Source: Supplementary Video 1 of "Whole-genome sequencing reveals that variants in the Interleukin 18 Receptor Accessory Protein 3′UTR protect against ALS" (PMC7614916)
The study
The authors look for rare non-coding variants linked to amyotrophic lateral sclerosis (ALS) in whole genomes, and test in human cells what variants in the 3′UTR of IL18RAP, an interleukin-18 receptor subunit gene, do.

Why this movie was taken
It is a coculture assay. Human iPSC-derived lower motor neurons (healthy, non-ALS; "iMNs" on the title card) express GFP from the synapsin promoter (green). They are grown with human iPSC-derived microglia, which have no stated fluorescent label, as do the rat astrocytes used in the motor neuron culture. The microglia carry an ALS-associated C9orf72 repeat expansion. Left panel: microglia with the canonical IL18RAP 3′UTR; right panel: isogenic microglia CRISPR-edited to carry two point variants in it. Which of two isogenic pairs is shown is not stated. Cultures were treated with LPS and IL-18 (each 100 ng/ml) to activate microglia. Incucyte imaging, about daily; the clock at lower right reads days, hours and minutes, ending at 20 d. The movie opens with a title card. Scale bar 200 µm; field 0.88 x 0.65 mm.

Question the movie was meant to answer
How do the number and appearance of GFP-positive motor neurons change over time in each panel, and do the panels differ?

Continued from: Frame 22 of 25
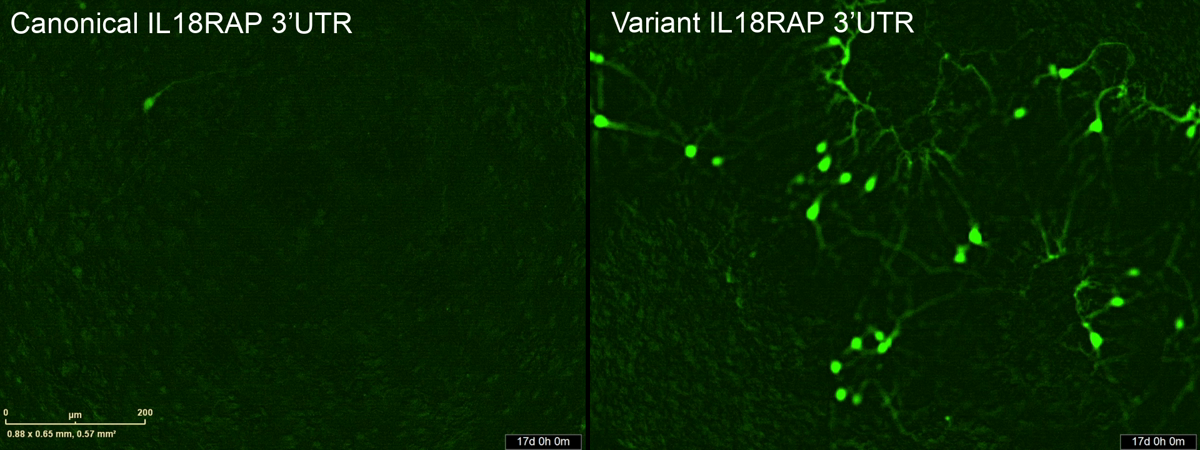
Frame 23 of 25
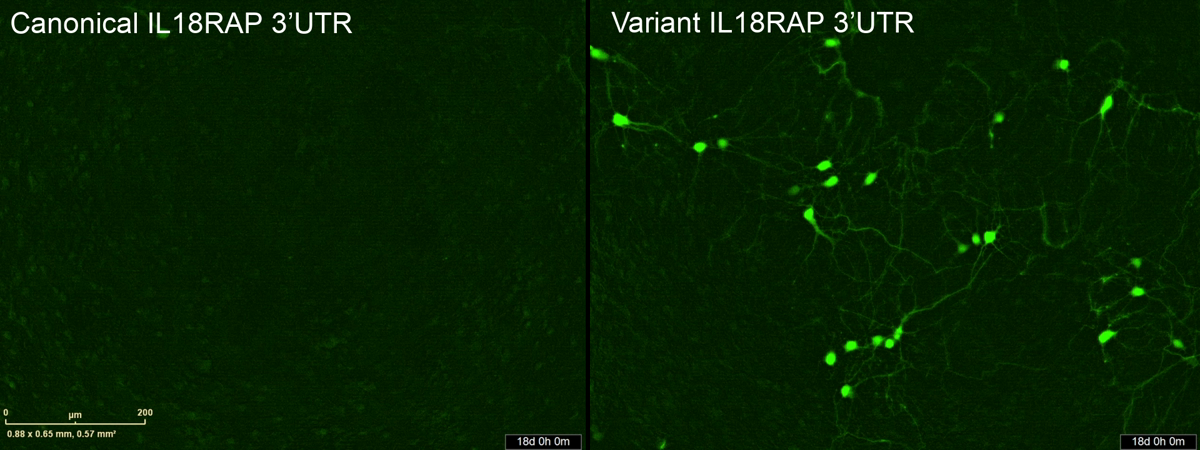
The variant-side neurons still hold an extensive network. Their fine neurites are resolved again, spreading from the central neuron and around the far-edge cluster, so they had persisted through the out-of-focus day 17. Some tangles and tufts have also opened into smoother, looping processes, suggesting that the neurites can relax or re-anchor. About 26 bodies remain. Two that sat at the far edge are missing, but nearby somata shifted that way, so they may have left the field.

The lower cluster has strung out along a bundle leading to the central group, consistent with somata moving along shared neurites. One upper neuron carries a short, beaded process, possibly an early sign of local degeneration.

With canonical microglia, no soma remains in the open field, but one is present at the upper edge, partly hidden by the panel label, and it still extends a process. It is probably day 17's survivor, displaced about 100 µm by field drift, its own movement or both. The survival contrast persists, with its microglial mechanism still inferred.

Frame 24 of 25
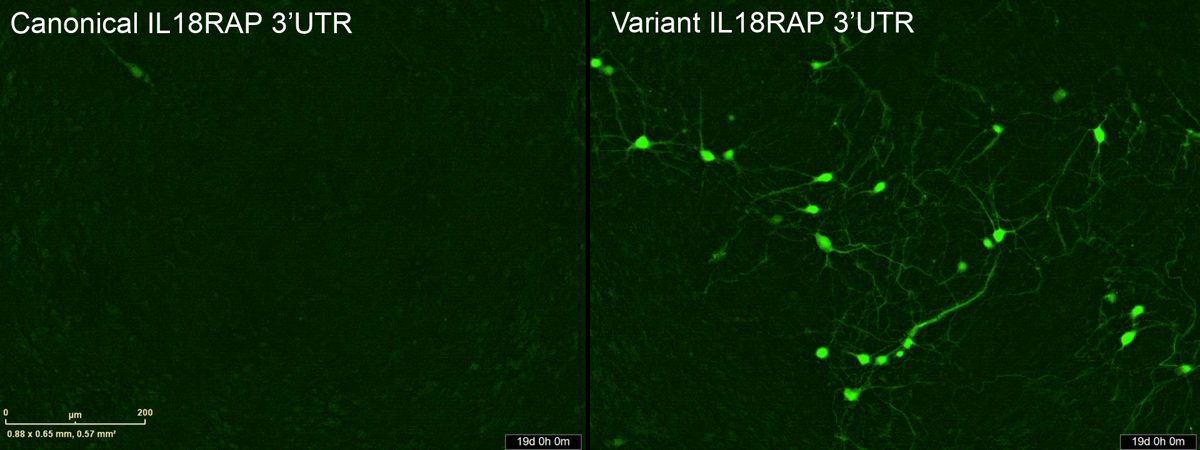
The last canonical-side neuron is still present: a dim, tapered soma has come back into the open field with a long process trailing behind it, directed as it was on day 18. It is probably the day 17 survivor, displaced rather than dead on day 18. Its GFP is much weaker than that of most variant-side neurons and only about half as bright as the survivor was on day 16, which could mean declining health, falling reporter expression or poor focus.

Variant-side neurons hold at about 27 bodies and still maintain their arbors. The lower cluster's link to the central neuron has become a thicker, brighter cable, probably because neurites fasciculated along it, although sharper focus may contribute. The central neuron carries several upward processes and has separated from a dim neighbour. In the nearby upper group, two close somata have moved from roughly 25 to 50 µm apart and now taper along their neurites, consistent with translocation. One upper neuron has turned dim and blurred, so injury or defocus remains possible. The survival contrast is unchanged.

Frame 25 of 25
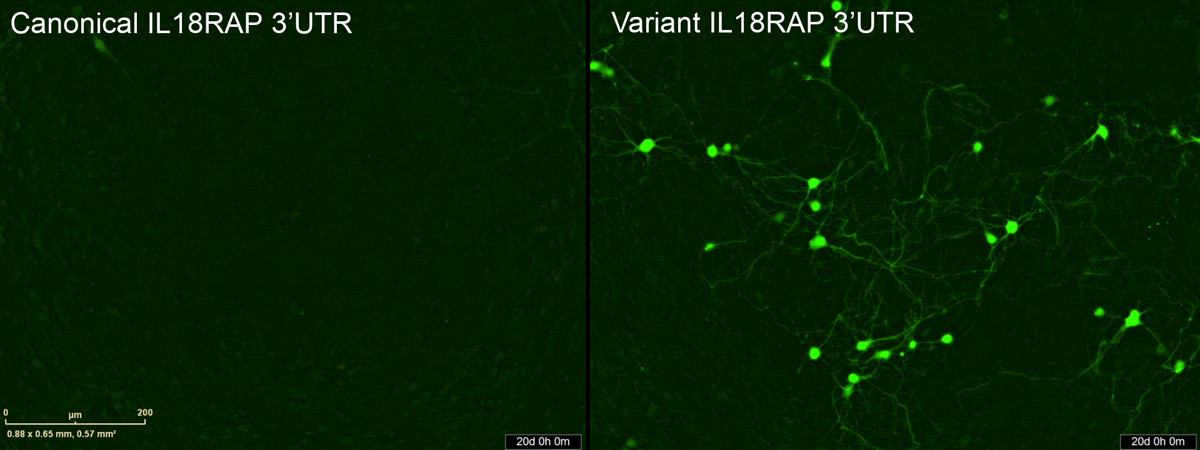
Motor neurons with variant microglia end day 20 near their starting number, about 28 bodies, and are still rewiring. The cable strengthened on day 19 has given way to a thinner, kinked and partly beaded course, so that bundling was not lasting: its neurites probably separated or lost tension, though local degeneration is possible. Neurites from several directions now meet at a point without a visible soma, perhaps crossing or adhering there. The close pair near the far edge appears as one branched body, probably by aggregation. The dim neuron near the central cell is gone from its place, but a new body lies about 105 µm away at the end of the lower chain, so it may have travelled there. A separate neuron in the upper group lacks a clear match, so occasional loss remains possible.

With canonical microglia, one dim soma remains near the upper edge, about as bright as on day 19; faint neurites opposite may belong to cells outside the field. Starting from similar density, the panels thus diverged mainly from day 8. Reduced microglial toxicity fits, but one field per genotype cannot establish the IL-18 mechanism.

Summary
Healthy motor neurons shared a dish with astrocytes and C9orf72 microglia stimulated with LPS and IL-18. From other work, these stimuli converge on NF-κB, and LPS-primed C9orf72 microglia can be toxic to cocultured healthy motor neurons [PMC10517114]. The IL18RAP 3′UTR variants could tune the IL-18 arm, but only the neurons report here. On day 1 both cultures held roughly 25 to 35 GFP-positive somata. Through day 7 neurons in both extended neurites, clumped and moved, with modest thinning to about 20 (canonical) and 25 (variant). Between days 7 and 9 canonical-side neurons fell to 10 to 12, then disappeared almost singly: about five by day 13, two by day 16 and one dim soma at day 20. Variant-side neurons stayed at about 26 to 30 and built branched, linked arbors from about day 9, remodelling them to the end; an apparent loss of fine mesh on day 17 was mostly poor focus. Their changing counts reflect clumping, cell movement and field shifts, since motor neurons do not divide.

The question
The panels differ strongly. GFP-positive neurons are almost lost with canonical microglia but stay near their starting number with variant microglia (frames 6, 12, 14, 18, 21, 25). Appearance differs too: canonical survivors show few neurites, though some keep long ones until late, whereas variant-side neurons carry extensive arbors. One canonical neuron rounded up before vanishing (frames 21–22), consistent with death, and the last survivor's GFP fell by about half from day 16 to day 19.

The movie answers the descriptive question clearly for these two fields, but the genotype question only partly. It shows one drifting field per genotype, without unstimulated or microglia-free controls. Some disappearances could be detachment, exit or GFP loss. It shows neither microglia nor IL-18 signalling.

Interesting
First, canonical-side loss is slight until day 7 and then persists. The number lost per day shrinks because few neurons are left; from day 9 to 17 roughly a quarter of the remaining neurons still go each day, so there is no sign of a resistant remnant. A toxic factor may cross a threshold around day 8 and then act steadily. Confidence is moderate for the delay and low for the rate, because counts are small and the field drifts. Hourly imaging with a death dye, daily cytokine assays and medium transfer would test it.

Second, somata seem to travel along their own or neighbours' neurites in both cultures, sometimes reversing; one variant-side soma probably moved about 110 µm between days 12 and 13, and a canonical one about 70 µm along its own process by day 14. Tension or active translocation could explain this. Confidence is fairly high for movement, low for mechanism. Frequent imaging with sparse nuclear labels, plus myosin II or dynein inhibition or laser-cut neurites, would separate them.

Third, many canonical-side neurons vanish within a day with few or no fragments, while one set of presumed fragments in the variant culture lingered for about a week (days 7 to 14). Canonical microglia may clear, or even engulf, neurons more efficiently; detachment is equally possible, and a few canonical losses did leave specks or faint threads. Confidence is low. Labelled microglia, a pH-sensitive neuronal reporter and phagocytosis blockers would test it.

